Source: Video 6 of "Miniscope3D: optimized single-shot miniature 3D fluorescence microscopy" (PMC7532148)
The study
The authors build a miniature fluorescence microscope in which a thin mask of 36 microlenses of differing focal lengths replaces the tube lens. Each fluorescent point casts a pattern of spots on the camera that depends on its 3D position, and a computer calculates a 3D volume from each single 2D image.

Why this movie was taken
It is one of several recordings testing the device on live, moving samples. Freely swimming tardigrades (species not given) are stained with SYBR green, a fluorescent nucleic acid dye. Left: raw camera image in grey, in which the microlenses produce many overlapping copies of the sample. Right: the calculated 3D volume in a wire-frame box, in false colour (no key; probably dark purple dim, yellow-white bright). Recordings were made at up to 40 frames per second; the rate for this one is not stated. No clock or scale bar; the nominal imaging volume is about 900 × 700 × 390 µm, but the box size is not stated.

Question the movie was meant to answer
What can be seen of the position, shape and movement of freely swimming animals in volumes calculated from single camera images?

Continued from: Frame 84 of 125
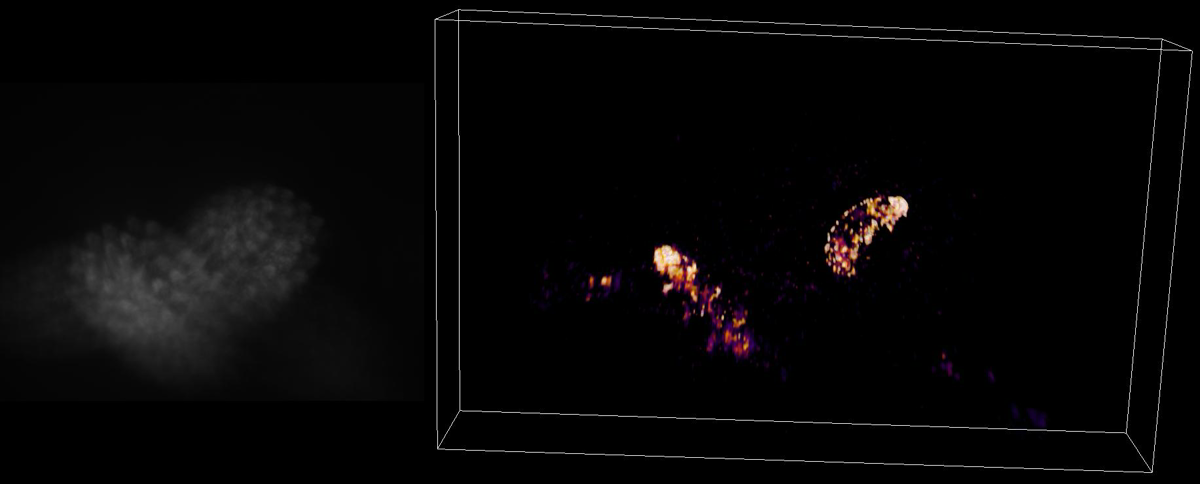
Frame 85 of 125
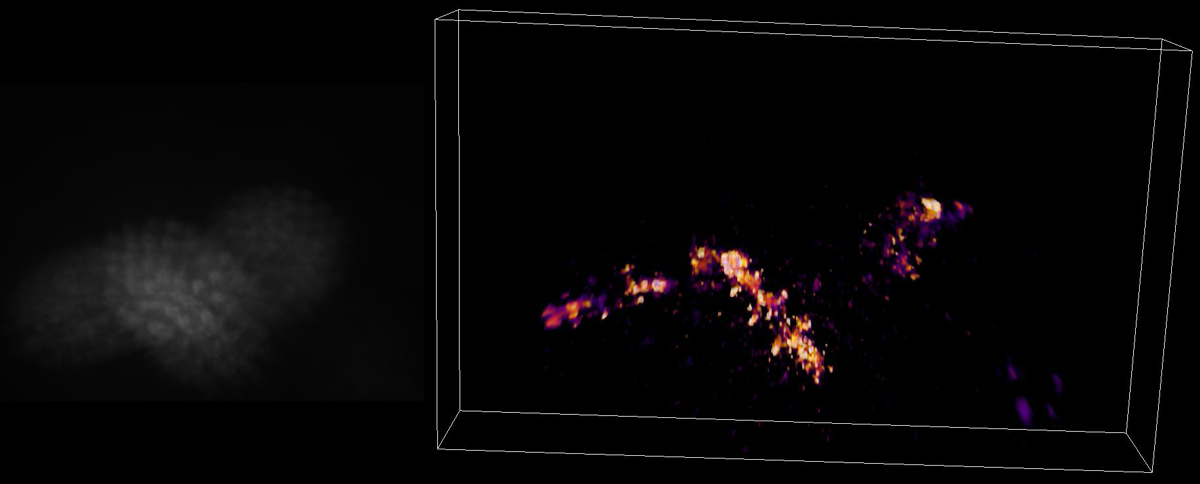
The tardigrades are displaced together a fourth time, roughly twice as far as before, and no separate stroke can be resolved. The arched and elongated animals shift the same way by nearly equal distances, as does the raw pattern, again fitting a moved slide or microscope. The arched animal's dorsal row breaks up and its bright end doubles; a similarly spaced patch appears beside the elongated animal's bright end. Both fit mixed light, so neither shows uncurling or contact with the mobile animal.

The elongated animal's rear trunk returns, confirming that its loss at frame 84 was not contraction. Its side clusters keep their places along the trunk despite the jump, strengthening the reading of leg cells over fixed reconstruction artefacts.

The mobile animal brightens, and a longer outer cluster appears roughly in line with its near end, alongside a new lobe in the raw pattern. Its far end has probably been carried back into view, favouring the field edge over tilt for its earlier fading, though another animal could be entering.

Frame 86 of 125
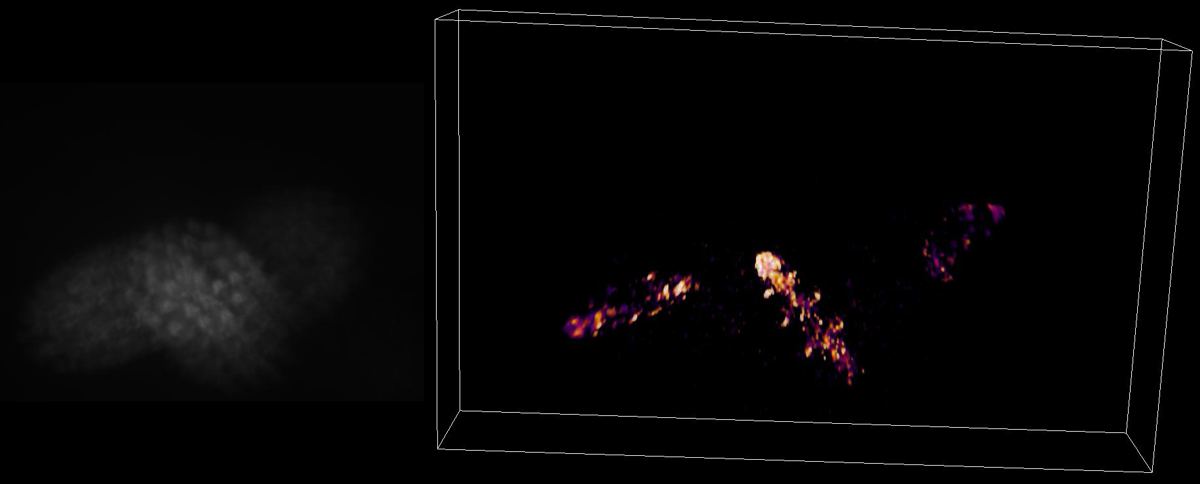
None of the tardigrades makes a clear stroke of its own; the fourth displacement continues, carrying the mobile, elongated and arched animals the same way by similar distances. The patch beside the elongated animal's bright end has gone, which supports mixed light over contact.

The mobile animal now shows a nearly continuous chain of points from its near end to the outer cluster, in a straight body nearly as long as the elongated one. This makes the outer cluster very probably its own far end rather than a second animal entering, and favours the field edge over tilt for its earlier loss.

The elongated animal's side clusters keep almost the same spacing from its bright end, so these probable legs are not stepping. Its rounded end is densely packed with stain, fitting brain nuclei, though stained gut remains possible.

The arched animal dims sharply as its raw lobe fades, and the cluster beyond it disappears. Both are probably being carried toward the field edge, not losing dye.

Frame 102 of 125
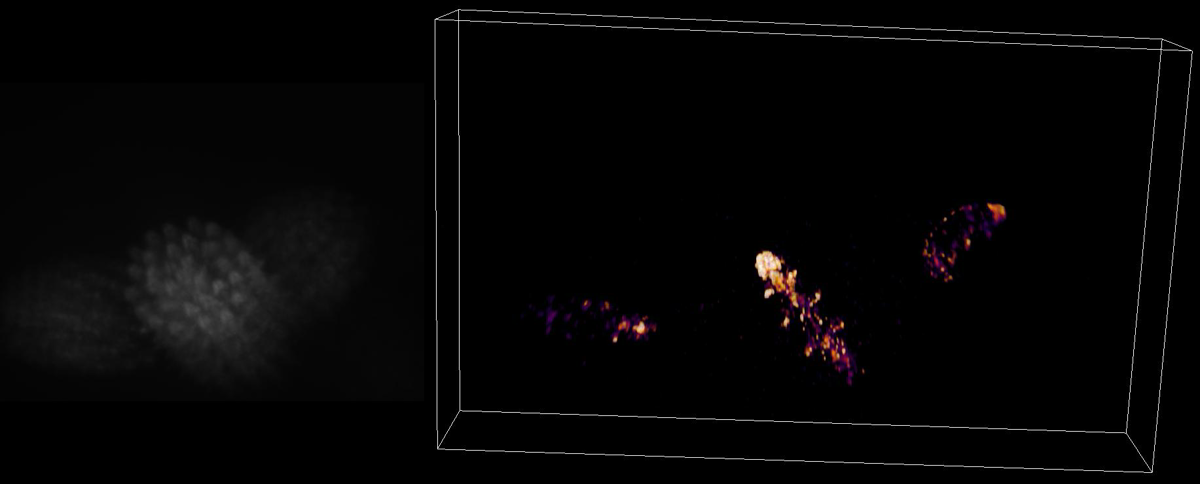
The mobile tardigrade resumes moving on its own, drawing away from the elongated animal and then turning. The fourth displacement has ended and its neighbours stay fixed, so neither stage motion nor flow explains this. It travels along its own body line at a steady pace through frame 91, covering about a quarter to a third of its length, with the outer end leading. That end looked compact and rounded at frame 86, like the elongated animal's probable head, so this may be forward, head-first travel, but the identification is tentative. The near end then swings sideways in small steps through frame 102 while the far end shifts slightly the other way, and the body line passes from oblique to a slight opposite tilt. Trunk muscles or paddling legs probably drive both phases, though no leg is resolved. The outer end dims as the animal's raw lobe reaches the field edge, again favouring lost capture over dye loss.

The elongated animal's paired side clusters hold their places throughout, so its probable legs are still not stepping.

The arched animal recovers only slightly from frame 86 and stays at about a quarter of its brightness before the fourth displacement, a lasting loss that fits the field edge. Its interior looks emptier than before, but nuclei seen there earlier have probably only dropped below detection.

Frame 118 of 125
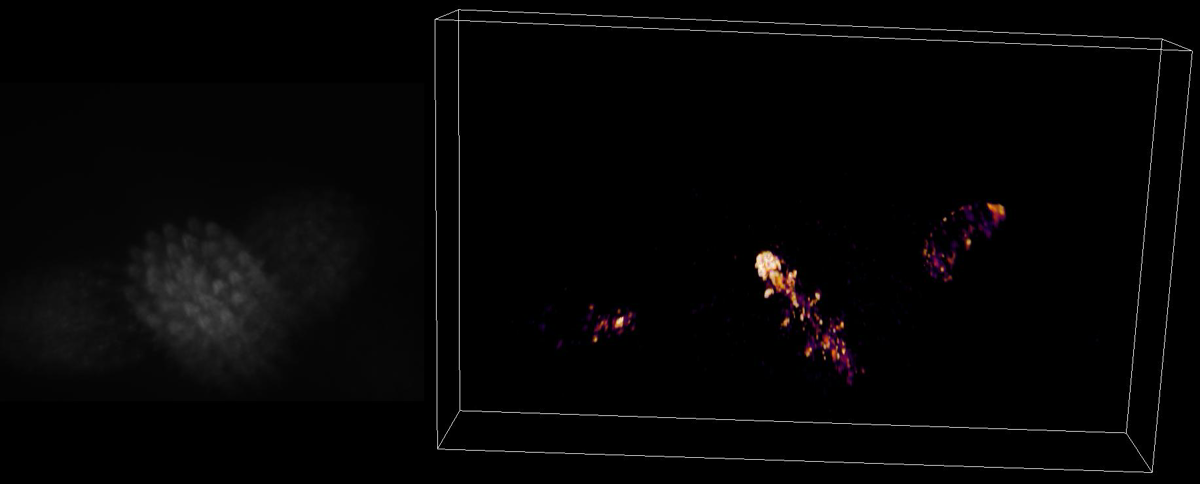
The mobile tardigrade keeps working its trunk while drawing farther from the elongated animal. Its near end moves off a little through frame 107, then swings quickly sideways by frame 110, by about the width of the elongated animal's bright end, and the body line reverses its tilt. It holds that posture through frame 113, then snaps back to its starting line in a single frame, the fastest step here, before swinging partly out again by frame 116. Alternate shortening of trunk muscles on opposite sides, against body fluid pressure, would probably produce this bend, hold and reversal. Elastic recoil of the cuticle could speed the return, and leg paddling could add to it.

Small points flank the trunk behind its near end in most views, and by frame 118 they form a clear pair. They could be leg cells, like those suggested in the elongated animal, but flicker prevents following a step.

The far end nearly disappears as the animal's raw lobe weakens at the field edge, so its apparent shortening probably reflects lost capture, not contraction.

The elongated and arched animals hold every visible feature in place. Sustained stillness fits rest, oxygen-starved immobility or death, and nucleic acid staining alone cannot separate these.

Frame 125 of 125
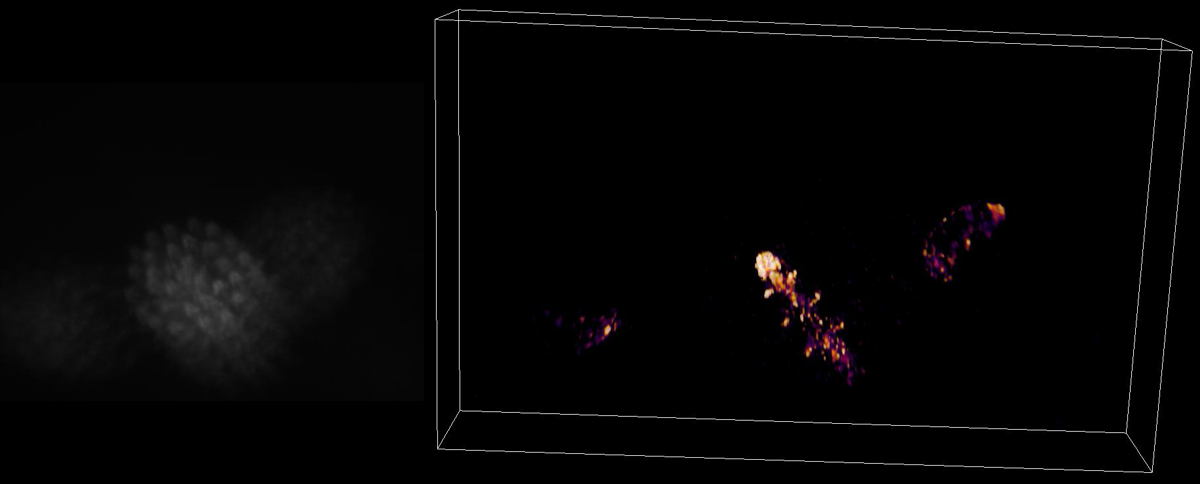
The mobile tardigrade keeps making small trunk movements while drawing slightly farther from the elongated animal. Its near end swings a little to one side by frame 119, moves off by frame 121, then eases back past its starting line through frame 125. The net displacement is only about half the width of the elongated animal's bright end. The slow reversal fits weak, alternating trunk muscle contraction, or legs pushing at the water or slide; rolling could contribute. Points flanking the trunk recur behind its near end at roughly similar spacing, modestly supporting leg cells, but they flicker too much to show stepping. Its far end stays faint at the field edge, so full posture is lost.

The elongated and arched animals again hold still. Across the recording, nuclear staining shows that one animal bends, turns and pauses independently. Measured against its neighbours it has also travelled roughly two body lengths, from beside the arched animal to the far side of the elongated one's bright end; the joint displacements hid this by bringing it back into view. Its neighbours move only when all are displaced together. The staining does not show which muscles act, or whether the still animals are alive.

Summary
A tardigrade moves by pulling thin muscles against a flexible cuticle kept firm by pressurised body fluid; without a foothold it can only bend, twist and paddle. SYBR green probably marks its nuclei, so the points outline each body. Only one animal clearly moved by itself. It bent and swung its ends (frames 1–49), nearly paused until 56, turned by 60, and turned again by 66–68. It swept past the elongated animal's bright end by 79, drew steadily away from it at 86–91, swung sideways at 107–110, held, snapped back at 114, and moved weakly to 125. Measured against its still neighbours, it travelled roughly two body lengths. Trunk muscles probably drove this, perhaps with legs, but neither was resolved.

The arched and elongated animals held their postures throughout, and a further cluster, perhaps a fourth animal, showed no movement of its own. They changed place only when everything was displaced together (complete by frames 61, 69, 80–81 and 86–87). Single raw images hold old and new positions at once, so the sample or microscope was physically moved, perhaps to keep the mobile animal in view; flow and cuts do not fit. The sudden partial dimming at 68 and 84 was the start of such moves. Other brightness changes mostly reflected capture, not dye uptake or loss.

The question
Partly answered. Lateral position is clear: animals stay separate in the volume while their raw patterns overlap (frames 1, 79), and shared displacement can be told from one animal's own movement (60–61, 66–69). Shape is clear in the best views: the arched animal's curve and dorsal row (62, 79), and the elongated trunk with paired side clusters (81, 125). Movement is readable as turns, pauses and net travel relative to neighbours (56–68, 69–79, 86–118), but not as leg steps, so swimming cannot be told from crawling. Motion during exposure breaks up or dims bodies (68, 80, 84, 85), and the field edge hides ends (79, 125). Depth was barely tested: the view is fixed and unscaled, so tilt, rolling and contact stay unresolved.

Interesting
First, two animals hold opposite postures, one curled and one stretched, while a third moves in the same water. They could be resting, oxygen-starved, dye-damaged or dead; immobile, stretched bodies are described both in hypoxic and in dead tardigrades (PMC10507709). The stillness is certain within this recording, its cause unknown. Aerating the water, prodding the animals, adding a membrane-impermeant death stain and comparing dye doses would separate these.

Second, the arched animal's evenly spaced dorsal row probably shows epidermal nuclei. The elongated animal's three side pairs and points at the opposite tip fit the four leg pairs, making its bright rounded end probably the head. If the mobile animal's rounder end is also its head, it travelled away head-first. I am fairly confident of the first, moderately of the second, least of the third. Confocal imaging of the same animals with a nuclear stain and a cuticle or muscle marker would test all three and show whether the bright ends are brain or stained gut.

Third, the mobile animal alternates holds with quick swings (22–26, 56–60, 107–114), suggesting bursts of motor activity. Confidence is low to moderate, because rolling, cuticle recoil and an unknown frame rate limit the reading. Timed high-speed recording with muscle calcium imaging, with and without a surface to grip, would test it.

